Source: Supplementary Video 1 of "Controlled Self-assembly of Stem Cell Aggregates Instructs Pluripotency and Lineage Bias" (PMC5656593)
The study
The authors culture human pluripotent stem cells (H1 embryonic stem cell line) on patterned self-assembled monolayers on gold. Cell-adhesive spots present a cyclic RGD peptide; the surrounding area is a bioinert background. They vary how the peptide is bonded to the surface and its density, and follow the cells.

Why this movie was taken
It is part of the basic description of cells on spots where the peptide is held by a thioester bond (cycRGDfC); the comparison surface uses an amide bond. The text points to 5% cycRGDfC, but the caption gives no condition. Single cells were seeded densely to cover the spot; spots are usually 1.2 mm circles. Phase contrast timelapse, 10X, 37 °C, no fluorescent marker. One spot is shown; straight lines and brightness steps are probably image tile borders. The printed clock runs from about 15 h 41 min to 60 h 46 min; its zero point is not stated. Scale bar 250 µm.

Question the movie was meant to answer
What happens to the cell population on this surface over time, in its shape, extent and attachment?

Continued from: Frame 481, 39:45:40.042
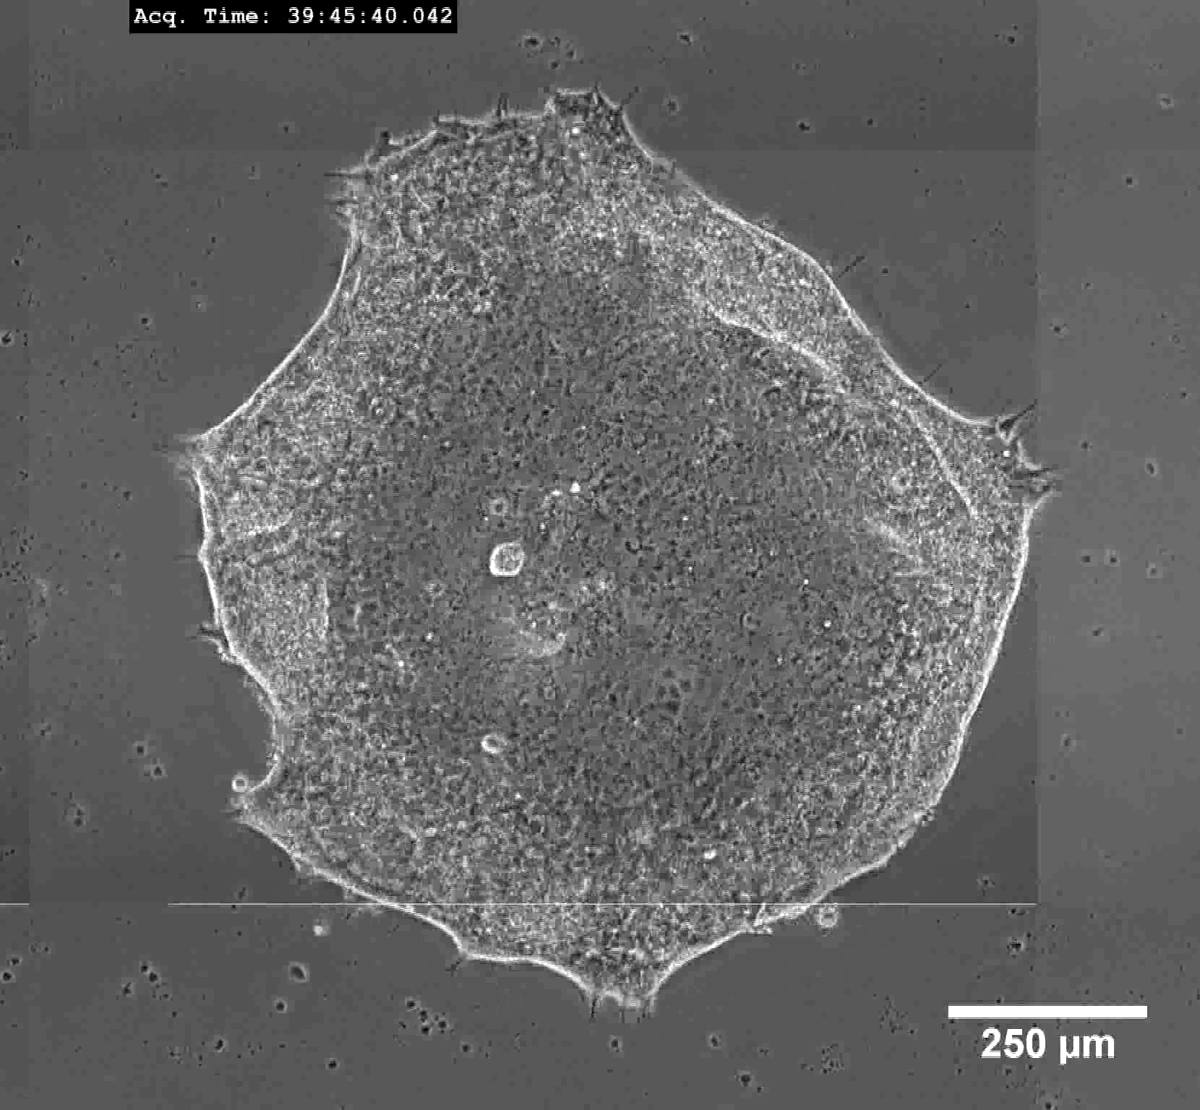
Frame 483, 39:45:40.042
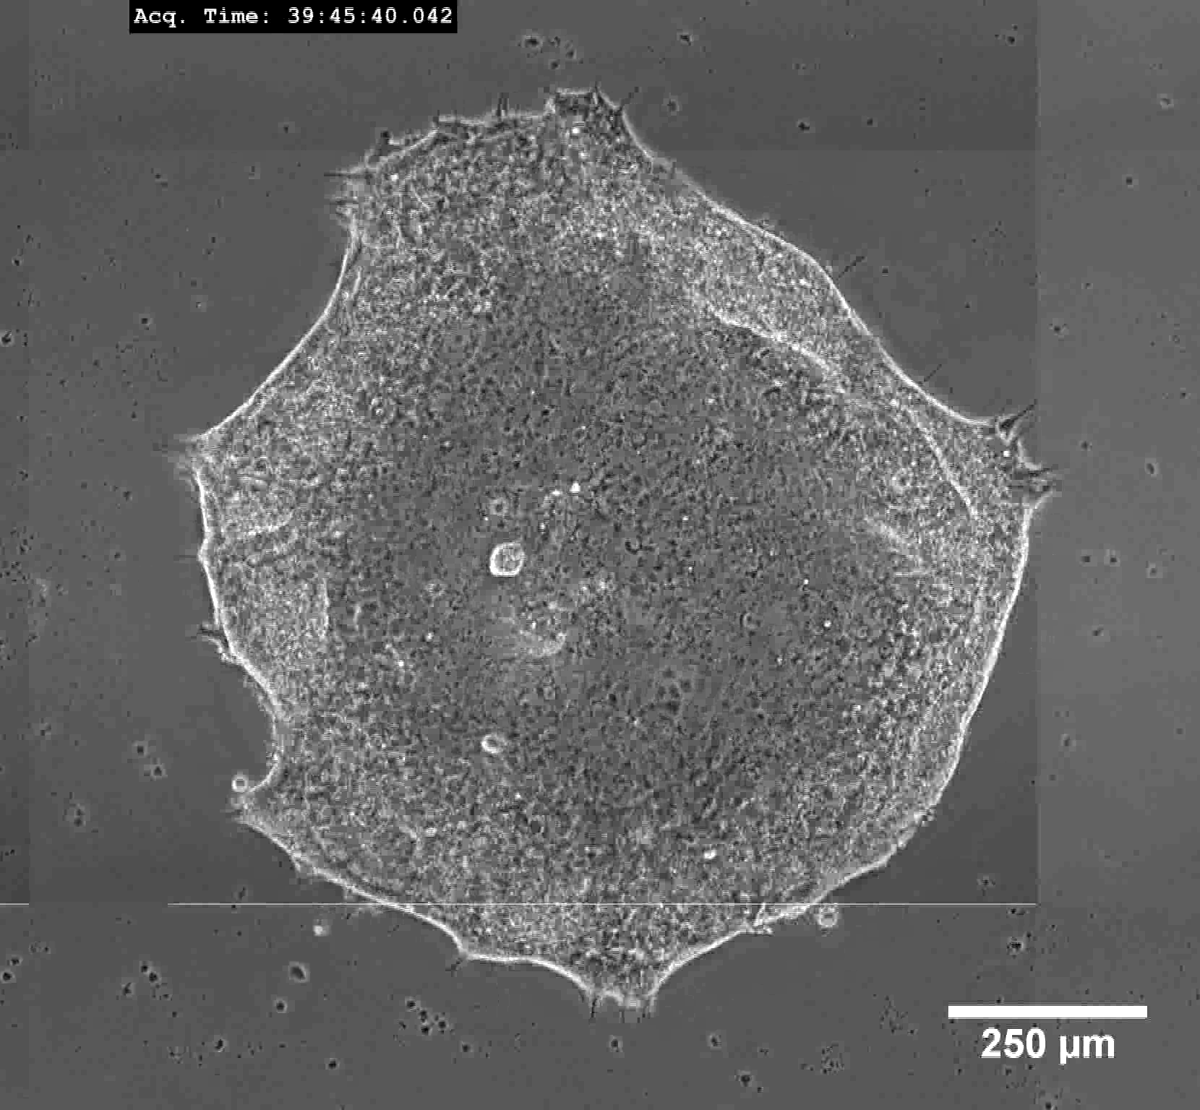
The sheet shows no change here because the clock has not advanced: this is the same moment repeated, with every anchor, crease and rounded cell in place. It therefore cannot be read as a pause in retraction or as a new balance between grip and tension.

The still state does qualify my phrase that the sheet is "hanging" from its corners. The margin is clearly strung in arcs between a few spiky grips at the top, upper left, left, right and bottom, but cells beneath the broad centre may also still hold the RGD surface. Phase contrast from above cannot show whether that basal contact survives.

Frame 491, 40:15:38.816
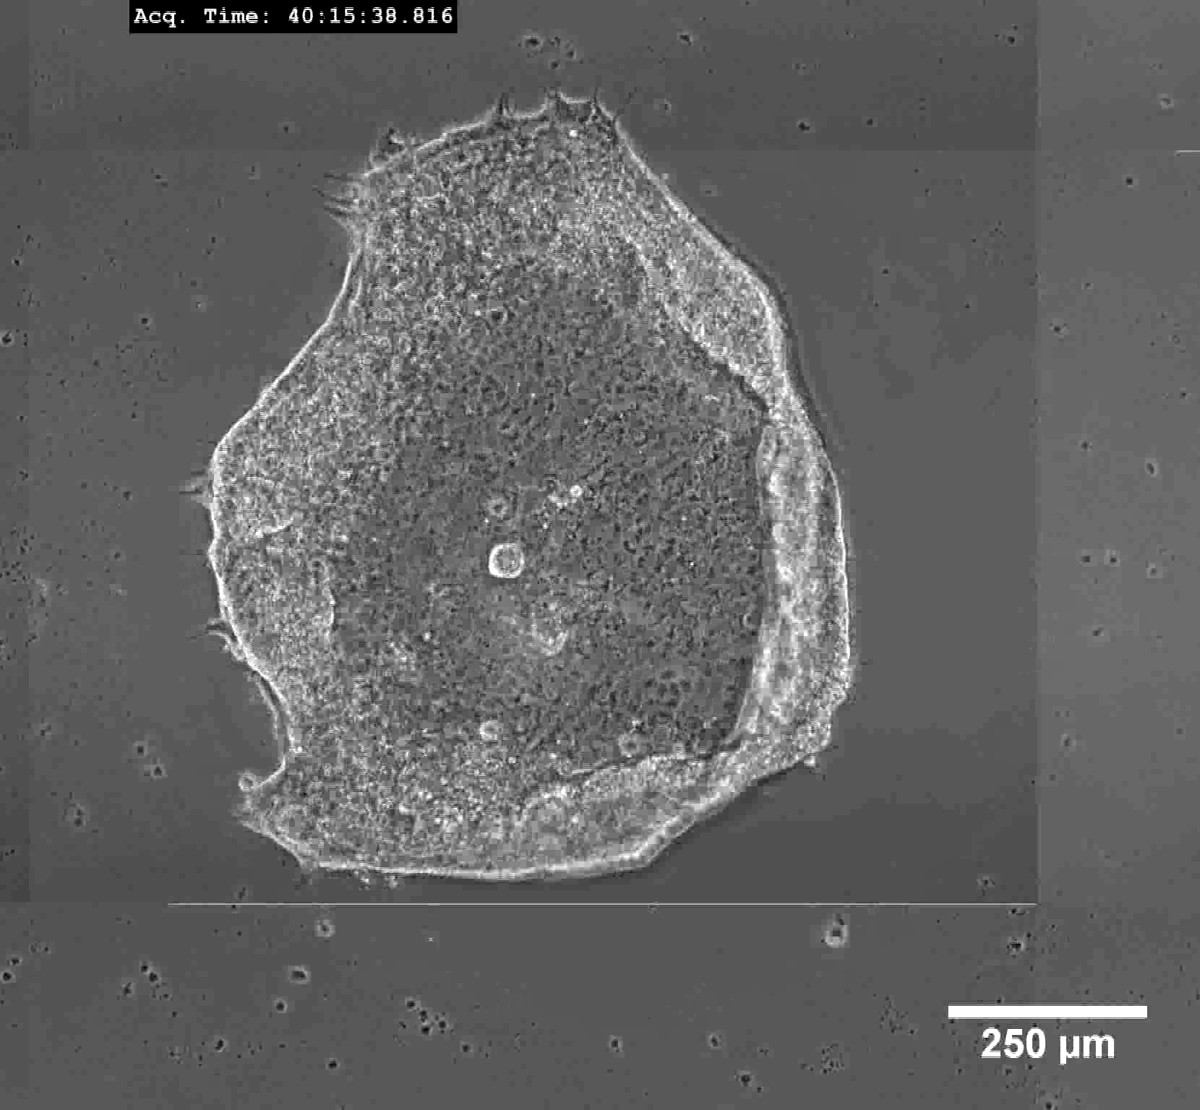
The sheet has peeled from its right and lower sides in one large step: the right and bottom corner anchors both failed within half an hour. The right corner recoiled by about 250 µm and the bottom margin by about 150 µm, far faster than epithelial crawling usually is, so stored actomyosin tension probably drove it. The vacated spot is nearly bare, so the cells let go of the surface cleanly rather than tearing from one another.

The centre barely moved: its rounded body and nearby cell pattern kept their places. This answers my earlier doubt, since central cells probably still grip the RGD, and only the freed rim was truly hanging. At the right, tissue that spanned nearly 300 µm is now packed into a bright band roughly 110 µm wide with a sharp inner border, probably folded or rolled back to the edge of the attached region.

The top and upper left still hold by spiky grips, while the left corner slipped about 30 µm, leaving strands behind.

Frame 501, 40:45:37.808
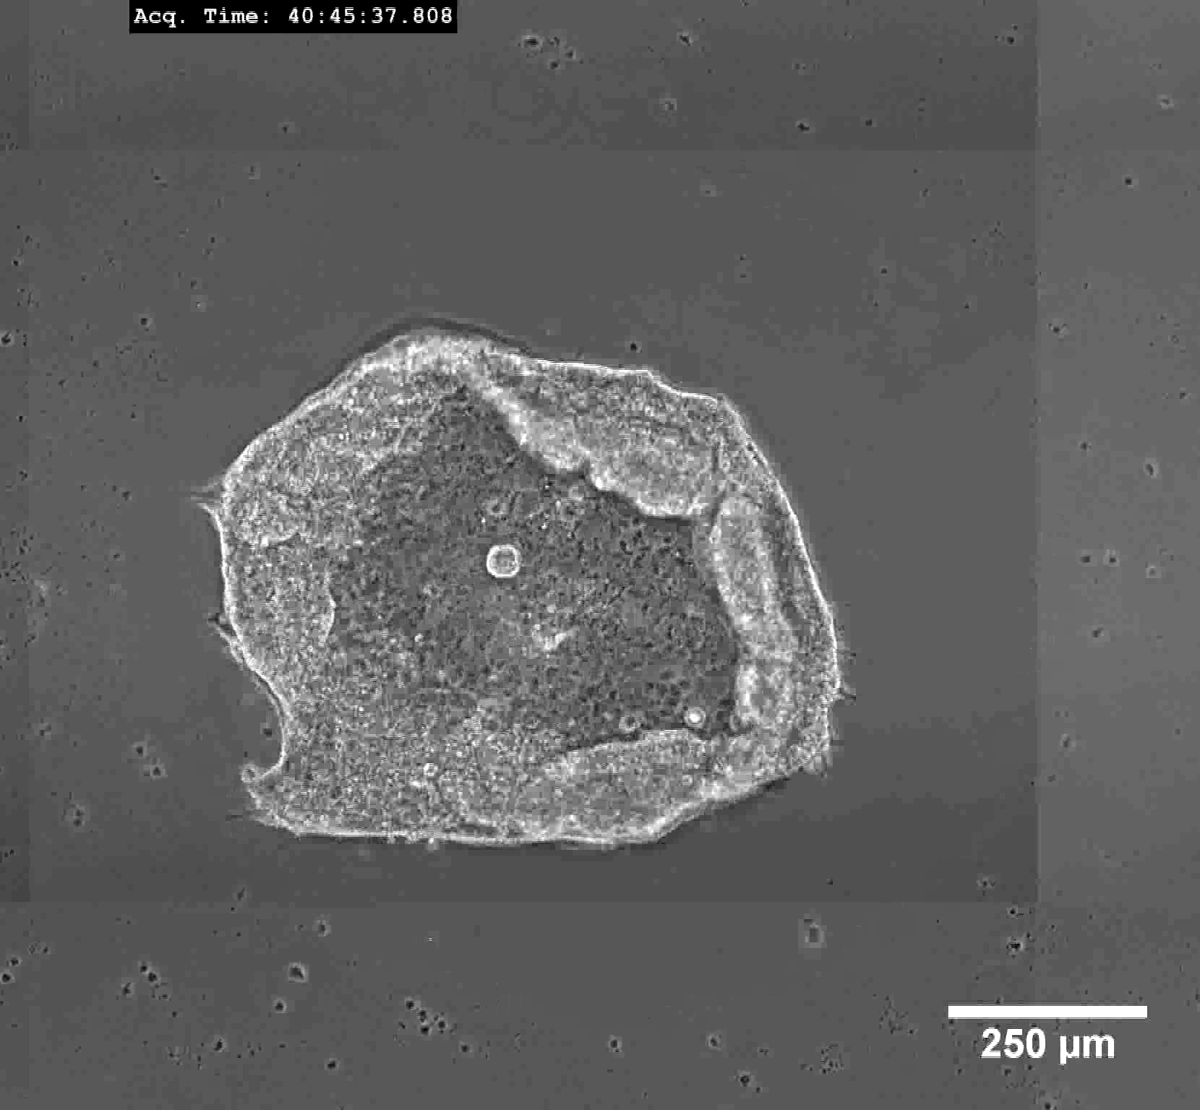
The top and upper left grips, the sheet's main remaining upper anchors, have both failed, and that side has recoiled as the right did half an hour earlier. The top margin is about 280 µm further in and leaves almost nothing behind, so the cells again stay joined to each other while losing the surface. The sheet now spans about 640 µm from top to bottom, down from roughly 970 µm.

The central rounded body still has not moved, which supports a centre that remains attached. The freed tissue is probably folding over it. At mid-height on the right, the band's inner lip advanced about 75 µm and its outer edge about 45 µm, yet cell patterns a few tens of micrometres ahead of the lip moved less than 5 µm. They are thus apparently being covered, not pushed together; toward the lower right both edges moved less than 20 µm. The upper right flap now reaches well over the fine-grained centre. Simple compaction fits this less well, though phase contrast cannot show the layering.

The left corner and its creases held, and the bottom slipped about 40 µm. Fine spikes at the lower right suggest the new edge still grips, or has regripped, the RGD.

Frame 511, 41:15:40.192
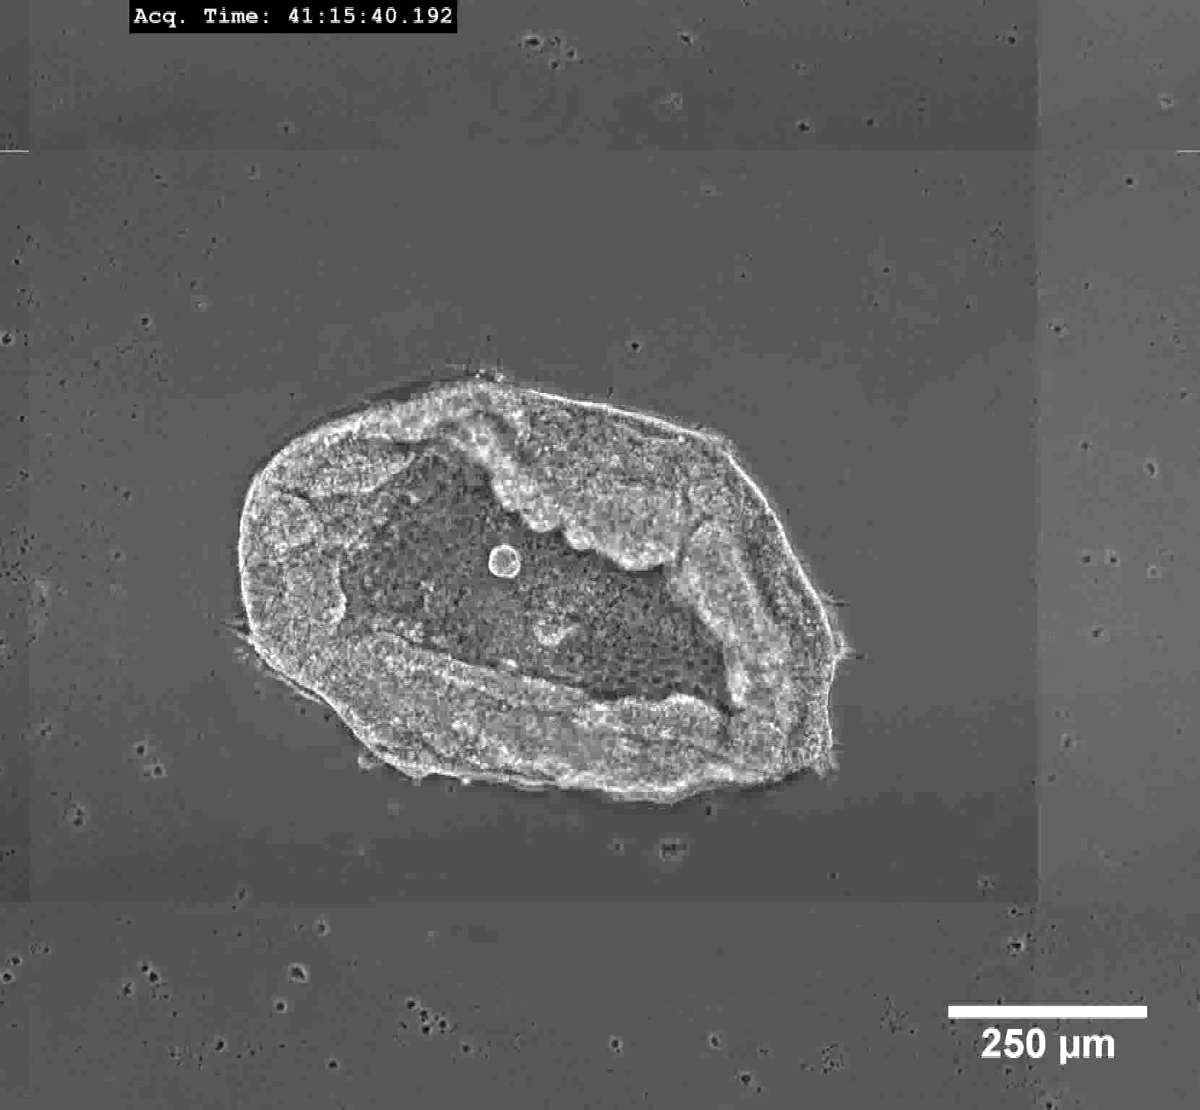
The sheet has lost its lower left corner, the last long prong on that side, and the freed tissue now closes over the attached centre from nearly all sides. The corner recoiled by about 140 µm, erasing the old left bay, and the upper left grip also released, leaving a smooth, rounded margin. The sheet now spans about 520 µm from top to bottom, down from 640 µm, and only a few fragments lie on the vacated surface.

Folding is now better supported than compaction. A new inner lip runs along the whole lower side, and small rounded cells that lay just ahead of the lower and upper right lips have disappeared beneath or behind them, while the central body and its neighbouring cluster stayed put. The upper right lip and its outer edge both advanced about 60 µm, so peeling probably continues beneath the fold as the flap contracts or slides inward. The right side still holds, with fine spikes, so the attached centre is becoming an elongated island.

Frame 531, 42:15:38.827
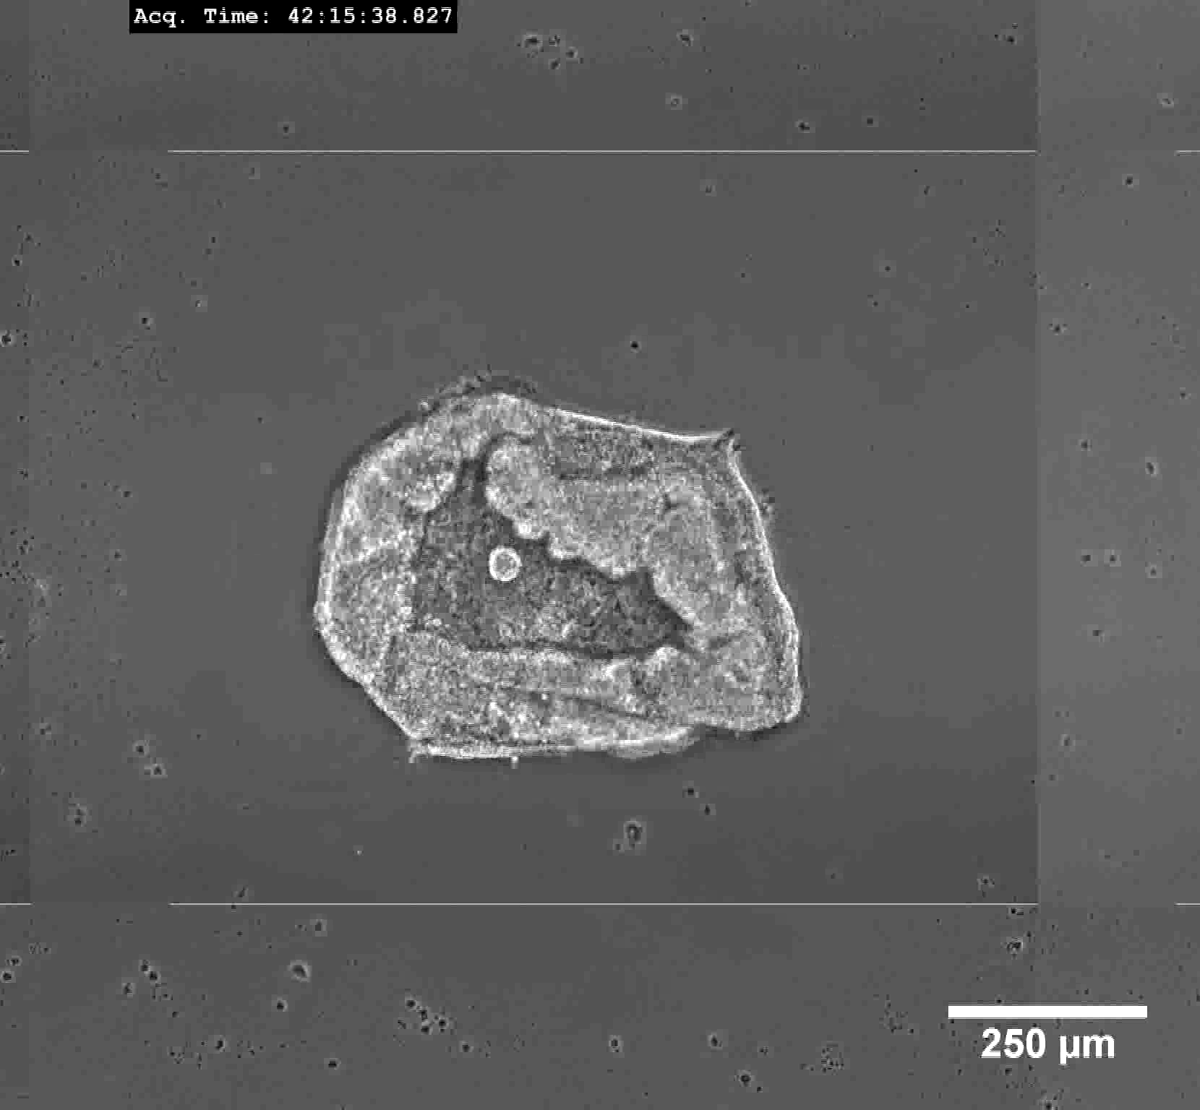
The two long ends of the sheet have now let go, so the aggregate is becoming compact instead of the elongated island I expected. The first half hour was mostly slow adjustment: an upper right grip sharpened into a point between concave edges, and fibres stood out at the top. By 42:15 the left and right grips had released. The left margin recoiled about 100 µm in all, the right about 50 µm, and overall length fell from about 750 to 600 µm.

On the left, the inner lip advanced about as far as the outer edge, while the central body stayed in place. The flap therefore probably rolled or slid inward over cells that still hold the RGD, with detachment spreading beneath it. The uncovered centre shrank markedly and a rounded lobe now protrudes over its upper part, consistent with thick, freed epithelium rounding up under its own tension. The upper right and lower left corners still look pinned.

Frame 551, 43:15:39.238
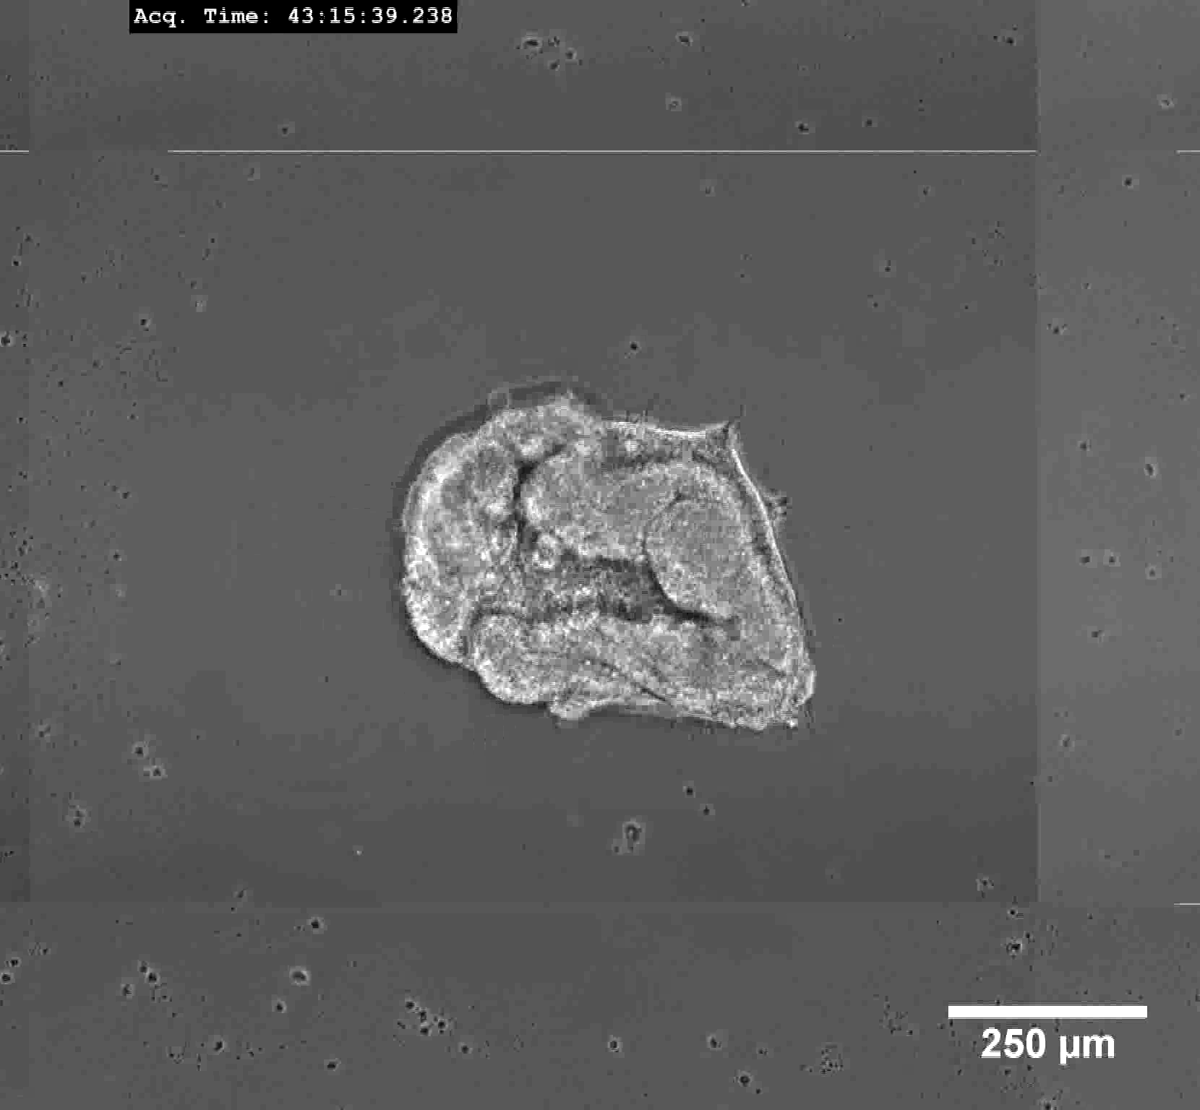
The sheet's hold is now lopsided: its left half has come away and is being reeled toward the still-anchored right side. The lower left corner, pinned an hour ago, failed within the first half hour. The left margin recoiled about 70 µm in that time and 35 µm more in the next, gathering into a rounded, haloed mass that is probably thick, freed epithelium.

For the first time in this retraction the central body moved, about 50 µm toward the right along with the neighbouring upper lobe. Detachment has therefore probably spread beneath the cells I treated as fixed, although incoming flaps could have pushed the body over cells still attached. The uncovered centre is now a narrow slot, and a smooth, rounded lobe overlaps it on the right.

The upper right corner held its place. The lower right corner advanced about 20 µm and became spiky, so cells there probably regripped the RGD or spread. A taut, straight edge now runs between these two corners.

